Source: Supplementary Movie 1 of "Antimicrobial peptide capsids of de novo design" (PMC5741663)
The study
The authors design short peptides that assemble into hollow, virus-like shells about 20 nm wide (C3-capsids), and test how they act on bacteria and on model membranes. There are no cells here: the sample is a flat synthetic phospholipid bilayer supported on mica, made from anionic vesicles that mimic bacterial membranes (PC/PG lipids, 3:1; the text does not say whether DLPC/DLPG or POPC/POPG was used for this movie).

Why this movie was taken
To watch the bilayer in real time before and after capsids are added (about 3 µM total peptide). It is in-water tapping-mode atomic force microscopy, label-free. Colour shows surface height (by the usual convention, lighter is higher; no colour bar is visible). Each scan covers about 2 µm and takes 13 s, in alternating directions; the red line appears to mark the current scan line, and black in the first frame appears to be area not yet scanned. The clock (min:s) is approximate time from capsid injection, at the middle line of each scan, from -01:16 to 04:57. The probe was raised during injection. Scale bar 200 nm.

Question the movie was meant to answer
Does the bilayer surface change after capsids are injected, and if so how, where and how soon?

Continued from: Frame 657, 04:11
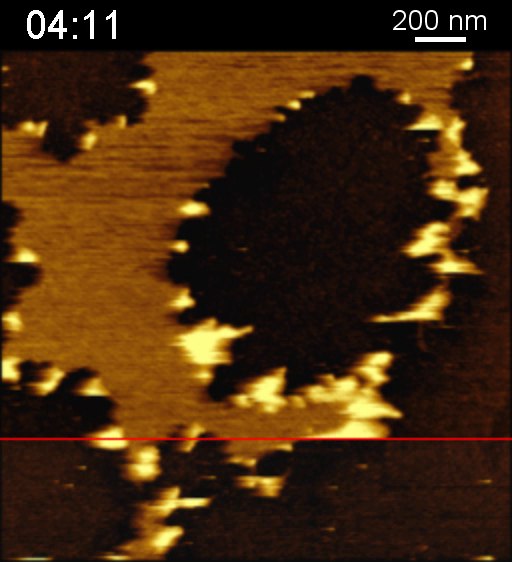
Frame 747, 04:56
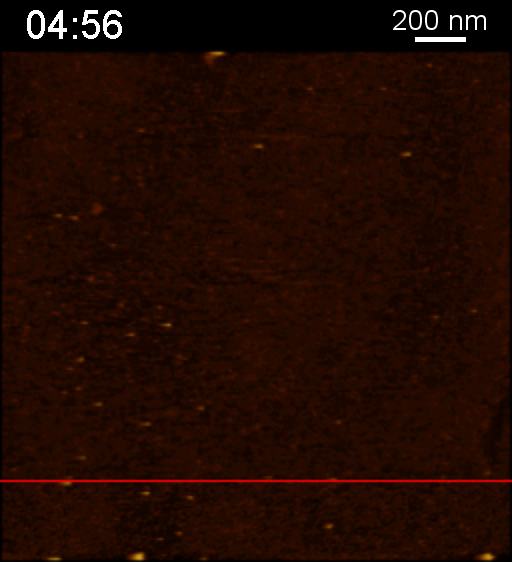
The capsids finish clearing the field, and the last stage is much faster than the earlier rim erosion. A membrane strip about 300 nm wide at 04:15 is down to a thread of roughly 40 nm by 04:26, a loss near 24 nm/s compared with 4-5 nm/s before. Broader membrane nearby, over 500 nm wide, is gone by its next pass. The open area rises from about three-fifths of the field at 04:08 to about 96% by 04:33. Fragmented membrane gives peptide more rim to attack per unit of lipid, the positive feedback proposed for another membrane-active peptide (PMC12735085), but this speed suggests that weakened pieces also detach, perhaps helped by the tip.

From about 04:18 the last patches stand only around half as high above the floor as intact membrane did. They may be thinned or reduced to one leaflet, or softer and pressed down by the tip; the change follows scan lines in places, so a change in tip contact is also possible.

By 04:33 only islands remain, one inside the field about 300 nm across, and the rim aggregates have mostly gone with the lipid. Aggregates were therefore probably intermediates in removal rather than stable deposits. That island shrinks to a faint low patch and then nearly vanishes.

At 04:56 the surface is level and continuous with the former hole floors, so it is probably mica, though thin residue cannot be excluded. Scattered specks could be leftover peptide or lipid. No resealing appears, and removal within the field is essentially complete in under five minutes.

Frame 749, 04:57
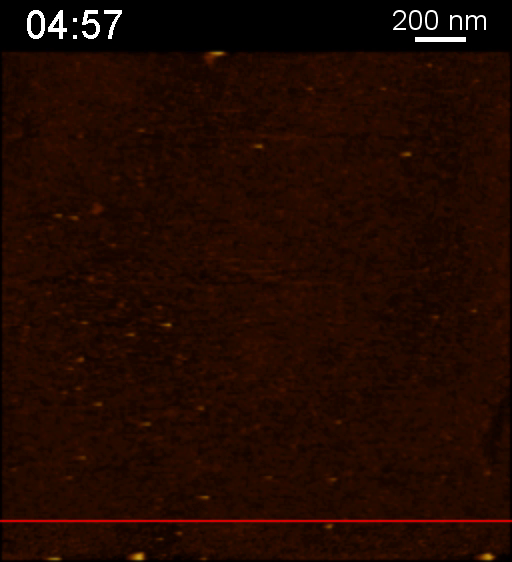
The membrane in this field has been stripped, and nothing rebuilds it over the last second. The tip retraces about another 8% of the field, a strip last probed roughly 23 s earlier, and finds the same level floor with no lipid patch or rim. The lack of re-spreading suggests that lipid has left as peptide–lipid complexes or detached pieces, or that peptide on the mica blocks re-spreading.

Only the small specks differ. One is gone, another is fainter, and a third lies about 55 nm from where one stood before, so it has either moved or been replaced. They are probably loosely held leftover peptide or lipid that desorbs, adsorbs or is pushed by the tip. Some could be single capsids, but height alone cannot identify them.

Overall, the bilayer was stable under repeated scanning before injection, then holes nucleated within about 23 s of injection and grew until they merged. This supports peptide-driven removal, although the tip may have helped.

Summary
Anionic PC/PG lipids form a fluid bilayer on mica, normally held together by the hydrophobic effect, with edge tension that closes small gaps. Before injection (-01:16 to about 00:00) the bilayer stayed level under repeated scanning, apart from one faint raised speck that recurred in place. For about the first 20 s with capsids, the part retraced showed no response. By about 22 s, a pit beside a raised body had opened where the speck had been, with small gaps at two field edges. By 00:47 a separate pit had opened mid-field in membrane that was level one pass earlier, and by about 01:20 it had met a second hole beside it. Holes grew from ragged rims at roughly 2-11 nm/s, opening about 10% of the field by 01:37, 28% by 02:27 and 38% by 03:17. Membrane between holes kept its height over this time, so lipid was lost mainly at edges rather than by general thinning. From 03:16 tall material, probably peptide–lipid aggregate, collected on rims. Remaining strips broke from about 04:03. From about 04:18 the last patches stood at roughly half the membrane's height, only islands remained by 04:33, and the field was essentially clear by 04:56, without visible resealing.

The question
Yes, the surface changes, and the movie shows this clearly. The level membrane at -00:19 gives way to scattered holes at 00:47, wide merged holes at 02:31 and a nearly bare floor at 04:57. Change starts at a few separate sites, then spreads outward from their rims. The onset is only bracketed: it was first seen at 20-22 s, but the affected area had not been scanned since the probe was raised. The cause and mechanism are answered partly. Stable scanning beforehand supports capsid action, but no injection without capsids is shown, the tip may have helped, and single capsids were not identified. Without a height scale, holes reaching mica remain probable, not proven.

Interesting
1. Few sites open although many capsids should reach this area, and the first pit opens within about 10 nm of a raised speck present before injection, whereas the mid-field pit has no visible precursor. Attack may start at pre-existing irregularities where these exist, and otherwise need clustered capsids. Confidence is moderate for that one site and low in general, because several gaps entered from outside the view. Mapping such specks over larger areas before injection, with fluorescent capsids over a range of doses, would show how often specks or clusters precede holes.

2. Rims stay ragged, stall and advance again, whereas a bare fluid edge should smooth and close. Peptide probably lowers edge tension, with uneven supply setting the pace. Confidence is moderate; mica pinning is the main alternative. Washing out free peptide mid-growth, or repeating on a cushioned bilayer, would separate these.

3. Rim aggregates appear late and mostly go with the lipid, as loss rises from 4-5 to about 24 nm/s in one strip and the last patches lose height. Another membrane-active peptide also erodes bilayer edges and gathers with lipid at rims, and more edge is proposed to speed the loss (PMC12735085). The aggregates may be peptide–lipid intermediates that detach in pieces. Confidence is low, since the tip may sweep them away or press the last patches down. Labelling lipid and peptide separately, and comparing unscanned areas at matched times, would test this.

